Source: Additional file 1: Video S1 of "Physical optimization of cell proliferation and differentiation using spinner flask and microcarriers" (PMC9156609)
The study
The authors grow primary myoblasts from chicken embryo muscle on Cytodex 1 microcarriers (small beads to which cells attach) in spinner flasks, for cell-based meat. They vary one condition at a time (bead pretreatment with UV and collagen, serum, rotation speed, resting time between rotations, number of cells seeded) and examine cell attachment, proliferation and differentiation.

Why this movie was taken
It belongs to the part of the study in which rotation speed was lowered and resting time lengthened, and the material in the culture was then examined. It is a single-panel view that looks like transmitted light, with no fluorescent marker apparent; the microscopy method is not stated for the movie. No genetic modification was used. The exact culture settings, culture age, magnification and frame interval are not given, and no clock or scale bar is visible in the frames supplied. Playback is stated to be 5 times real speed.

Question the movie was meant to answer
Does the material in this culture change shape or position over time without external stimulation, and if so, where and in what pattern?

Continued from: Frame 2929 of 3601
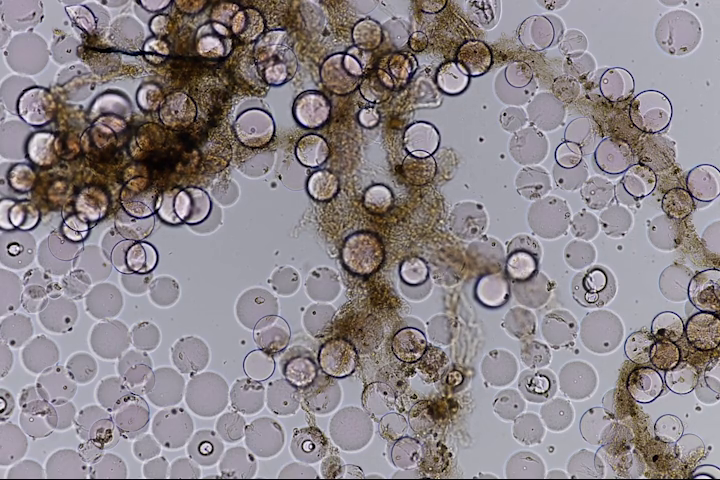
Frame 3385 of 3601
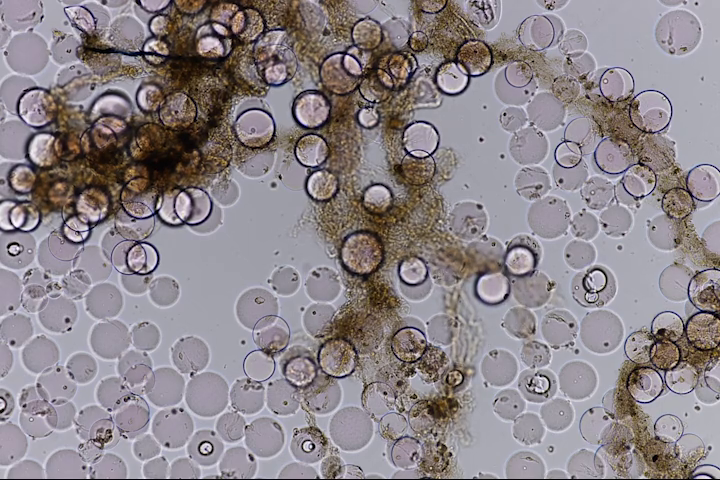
The dense mass suddenly gives back much of its pull early in this interval. Its carriers reach their most inward position near frame 2955 and, within about seven frames, jump outward by some 0.04 to 0.06 of a bead diameter while bare carriers stay put. They ease slightly further until about frame 3250 and then begin to tighten again, still further in than at the start of the movie. So the mass, too, pulls slowly and returns quickly, while keeping part of its compaction.

The cord meanwhile makes eight small outward strokes, 0.06 to 0.13 of a diameter at the upper tip carrier and about 35 to 90 frames apart. None coincides with the jump of the mass, which again points to separate contractile regions. After the last, near frame 3312, the cord pulls without interruption and draws the tip inward by about 0.15 of a diameter by this frame. A long pull after a run of short ones suggests variable firing or recruitment, not fatigue.

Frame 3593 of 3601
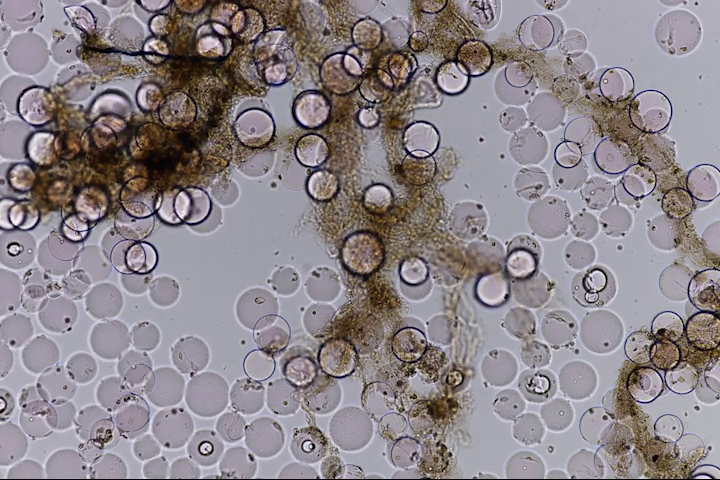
The cord ends its long pull in one quick outward stroke and returns to shorter cycles. The tip creeps inward until about frame 3410, then swings outward by nearly a fifth of a bead diameter within some fourteen frames. Further strokes follow near 3459 and, in several small steps, from 3508. By this frame a new inward pull has begun. Cord beads move in step by a few hundredths or less, and bare carriers stay put.

The long pull was followed by a large stroke and the short pulls by small ones, so the size rule seen throughout still holds. The stepwise stroke suggests that groups of myotubes let go, or fire, one after another.

The dense mass tightens again by about 0.03 to 0.05 of a diameter, starting another slow pull of its own. Repeated cycles along one path, with no evident stimulus, support spontaneous contraction, though sarcomeres and calcium remain unseen and the movie does not show which phase is the active one.

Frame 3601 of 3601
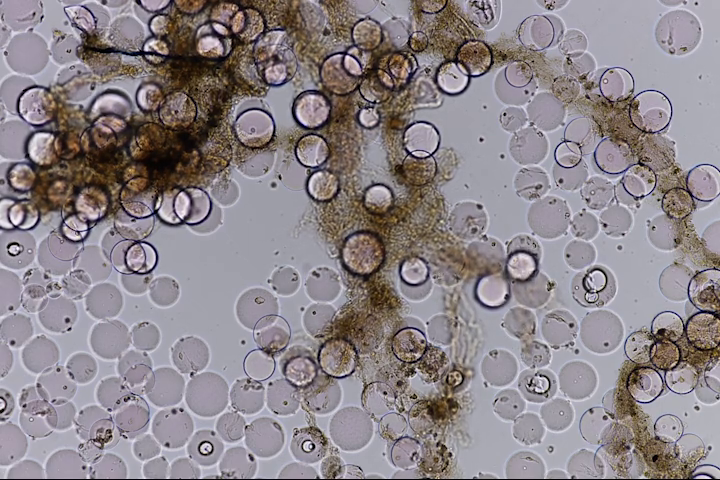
The cord makes one last small outward stroke as the movie ends. Within these frames the upper tip carrier moves outward by just under a tenth of a bead diameter, its neighbour by about two thirds of that, and beads of the central cord shift the same way by about a hundredth. The dense mass stays tightened and bare carriers stay put.

This is an ordinary stroke closing a short pull, so activity continues to the final frames at about the same pace and size as in the preceding part. Probably a group of myotubes relaxes as calcium is cleared and stretched matrix draws the branch back; a brief contraction on the branch side is the alternative.

The movie therefore shows sustained, self-repeating movement of one cord and its branch, with slower cycles in the dense mass. Spontaneous contraction explains it best, while the identity of the contracting cells is still inferred.

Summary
Cells and probably their matrix bind Cytodex 1 carriers into a dense mass and branching cords, so tension in one place can move beads elsewhere. The central cord and its side branch cycle from the first frames to the last: a slow inward pull, then an outward stroke that usually takes 7 to 20 frames. About 55 strokes occur, and there is no lasting lull. The branch tip moves by about 0.05 to 0.4 of a bead diameter per stroke, cord beads by a few hundredths, and the pale strand below the branch moves with them. Pulls deepen over frames 585–694 with only a partial reset near 603, and the largest stroke follows at 694–715. Later cycles are shorter and smaller.

The dense mass has a slower rhythm. It tightens, gives part of this back in sudden jumps (clearest at 2262–2283 and 2955–2962), and ends up to about 0.15 of a diameter further in than it began.

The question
Yes, the tissue moves repeatedly with no stimulation evident, although the frames cannot verify the culture conditions. Movement centres on the central cord, its side branch and the strand below, which swing back and forth along one path; the dense mass cycles more slowly, the far cord mainly creeps by a few hundredths of a diameter, and bare carriers on the floor stay still. The pattern is a repeating sawtooth with moderately variable timing: cycles average about 75 frames before frame 800 and 55 after 2400. The real rate cannot be given because the frame interval is unknown. Chick embryo muscle cultures are known to contract spontaneously, at one to three per minute in one study (PMC7221809). Contraction is the best explanation, not a demonstrated mechanism. Flow is unlikely, since bare carriers do not respond and two drifting particles beside the cord made no large jumps at the strokes.

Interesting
1. The pull is slow and the return quick, the reverse of a typical twitch. The pull keeps its pace instead of levelling off, and the gap between mass and cord widens at every stroke, so tension may build toward the mass and then be lost. Alternatively, a quick contraction on the branch side is followed by slow stretching back. I am confident of the waveform, not of which half is active. Calcium imaging with tip tracking would show which phase follows a calcium rise; cutting the tie to the mass, or the pale strand, would show which side pulls.

2. The dense mass and the cord share this waveform but can lose tension at different times, and the mass keeps part of its compaction. Separate groups of myotubes, or myotubes plus steady tension from fibroblasts, could explain this. I am confident of the movement, less of the cause. A skeletal-myosin inhibitor (BTS), then blebbistatin, could separate muscle from non-muscle tension.

3. Cycles become shorter and smaller (typical stroke about 0.14 of a diameter before frame 800, 0.10 after 2400), and the tip works about a tenth of a diameter further outward after about frame 1250. Firing may have quickened, or the branch slackened. Confidence is moderate for the trend and low for the cause. Longer recording, and electrical pacing at fixed rates, would test whether stroke size simply follows cycle length.

